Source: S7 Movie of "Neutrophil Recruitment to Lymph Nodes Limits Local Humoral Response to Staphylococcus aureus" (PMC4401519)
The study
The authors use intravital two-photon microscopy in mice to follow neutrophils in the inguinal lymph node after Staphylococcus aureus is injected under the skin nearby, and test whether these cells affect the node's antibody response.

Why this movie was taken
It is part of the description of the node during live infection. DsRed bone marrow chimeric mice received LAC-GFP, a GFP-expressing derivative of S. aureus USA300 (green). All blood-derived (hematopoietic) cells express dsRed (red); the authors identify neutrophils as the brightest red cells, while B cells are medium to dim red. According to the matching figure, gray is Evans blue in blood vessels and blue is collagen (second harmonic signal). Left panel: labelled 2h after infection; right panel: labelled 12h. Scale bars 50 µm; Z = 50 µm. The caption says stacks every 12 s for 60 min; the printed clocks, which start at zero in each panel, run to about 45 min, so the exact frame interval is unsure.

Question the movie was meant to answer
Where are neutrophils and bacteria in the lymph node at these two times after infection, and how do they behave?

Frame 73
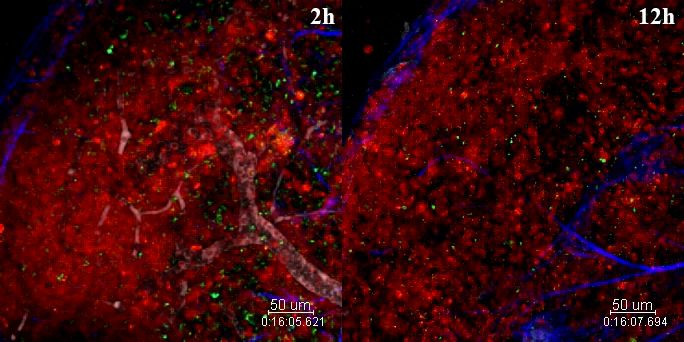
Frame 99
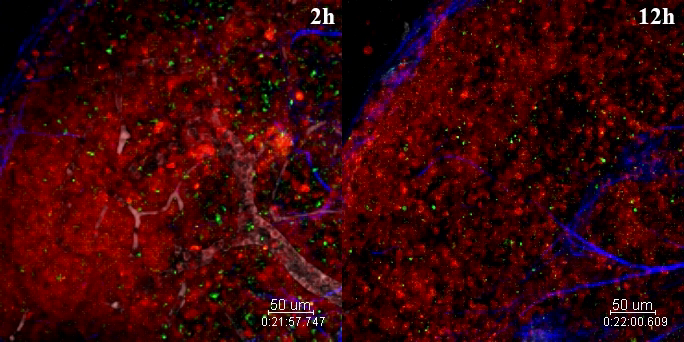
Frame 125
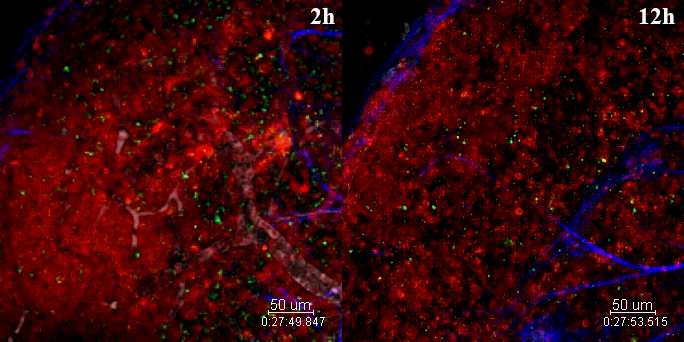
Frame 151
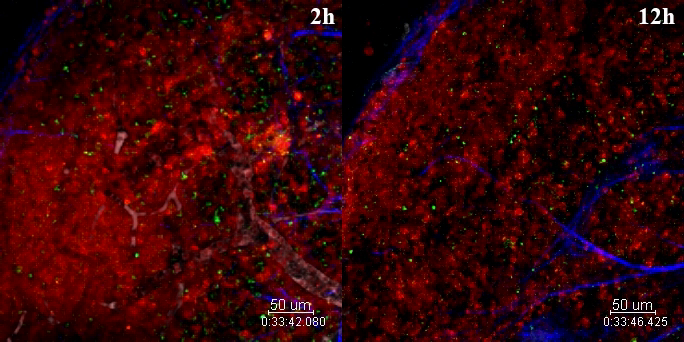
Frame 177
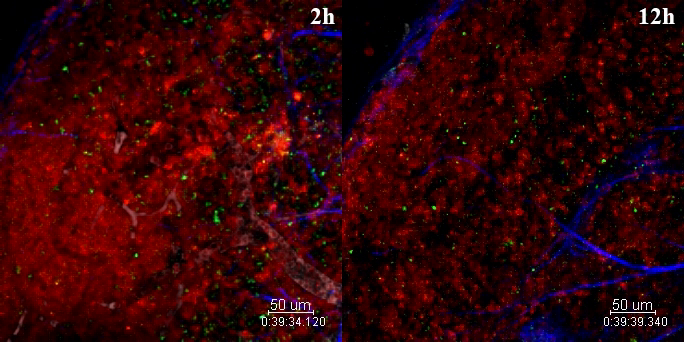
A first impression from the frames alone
A fixed S. aureus cluster seems to gain dsRed when a crawling cell passes, a candidate uptake event. Frames show: this cluster is mostly GFP-only up to about frame 58. At frame 63 the stretched bright dsRed cell lies against it, and from frames 63-75 to the end most sampled frames show GFP and dsRed mixed there, with the cluster still in place. Inference: a phagocyte, possibly the passing neutrophil, may have engulfed the bacteria, left membrane on them, or handed them to a resident cell. The notes followed the cell but not what happened to the bacteria beside it. Alternative: depth drift brought dim dsRed cells over the cluster, since nearby dsRed also changes with time.

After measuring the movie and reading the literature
Bacterial clump's red tint predates the passing cell
One clump of green bacteria in an infected mouse lymph node looks yellow after a red immune cell crawls past, but in none of its three specks did red step up unusually at the passage, and the one speck that reddened had done so about four minutes earlier.

Tests that would settle uptake, separate z-planes and an outside-only bacterial stain, cannot be run on this projected movie. The test that can be run went against the claim: red did not step up when the cell passed, in 0 of 3 specks.

The first reader saw a clump of GFP S. aureus near a collagen fibre tip in the 2h panel turn mixed red-green after a stretched bright dsRed cell passed, and suggested uptake, membrane deposit or hand-over.

The cell is real. It goes past in frames 58-78, beside the three specks A, B and C, not over them; its segmented edge stays about 7-8 µm from their centres in projection. The timing is wrong for the claim. Only B carries extra red. It had some in the first frames and climbed from +18 to +42 above its surroundings at frames 41-48, about four minutes before the cell was alongside. Red and green at B rose together. During passage B was slightly lower; afterwards it was +46 to +49, then it declined to +9. Against 262 unvisited spots, B's change to frames 71-90 is ordinary (48 equal or exceed it), and A and C lost red excess. The passing cell gained no green at the clump. The measurement does detect a true overlap: at a neighbouring site a red cell raises the excess to +37 and it returns to +2.

The appearance has a simple source: background red rises and structures drift sideways and fade, including a capillary, so the green and red layers of a 50-µm projection change their overlay. That depth drift is the cause is inferred. Spots already rich in red are common: 24% of 275 unvisited.

Three things speak against a wholly dull reading. B's rise before the passage is unusual for its neighbourhood (1 of 65 nearby controls equal it), so a dim cell may have arrived earlier. The red fraction of the clump rose more than in nearly all controls up to frames 63-90. And speck A lost its GFP more completely than all but 2 of 262 controls at that time. Yet A's fade began before the passage, 14 of 262 controls fade as much at some time, and A was singled out after looking.

The source paper already shows neutrophils carrying these bacteria (Fig 3) and taking up bioparticles (Fig 2, S2 Fig). Carriage of influenza particles by node neutrophils was shown with volumetric proof elsewhere. For this one clump, nothing new is established.

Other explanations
1. Uptake, deposit or hand-over by the passing cell: about 4%. Needs red gain at contact (0 of 3 specks) or GFP gain in the cell (none); single planes unavailable.
2. Speck A removed or its GFP quenched by the passing cell: about 6%. For: strong fade, 2 of 262 controls at that time, steepest after passage. Against: peak falls beforehand, 109, 88, 68, 55, 43, 15, 5; the capillary fades over the same period; the cell does not become greener; 14 of 262 controls fade as much at some time; A was picked after looking.
3. A different, dim dsRed cell reached B at frames 41-48: about 12%. It fits B's early local rise; against, G rose with R and no distinct cell is resolved.
4. Codec colour bleeding alone: about 3%. Specks are 2-4 px and red excess correlates with G at B (r=0.59), but A and C stay without red excess.

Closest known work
Nearest: PMC4401519 (source; opened passages, figures, S8): same tissue and bacteria, neutrophil uptake and carriage shown in general, not at this clump. PMC6881817 (opened passages): lymph node neutrophils phagocytose and transport inactivated influenza virus, with volumetric proof of internalisation; different agent, and no such proof here. PMC8231499 (opened passages): location of lymph-derived neutrophils in nodes, not uptake at a fixed clump. PMC9900177 (abstract only): S. aureus GFP is quenched in phagolysosomes, a lead for speck A. Left as new: nothing established.

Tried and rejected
Peak-hopping tracker: both target ROIs jumped onto B and gave a false gain (+19, +38). Centroid trackers slid between specks. Replaced by fixed drift-corrected ROIs for target and controls. Change-point scan of B gave frame 142, a late fall, not the passage. First registration script failed. The amber site as target: mixed from the start, so used as positive control. My earlier draft put B's rise 7-8 min before contact; the printed clock gives about 4 min. Searches for hand-over or trogocytosis in nodes gave no direct match.

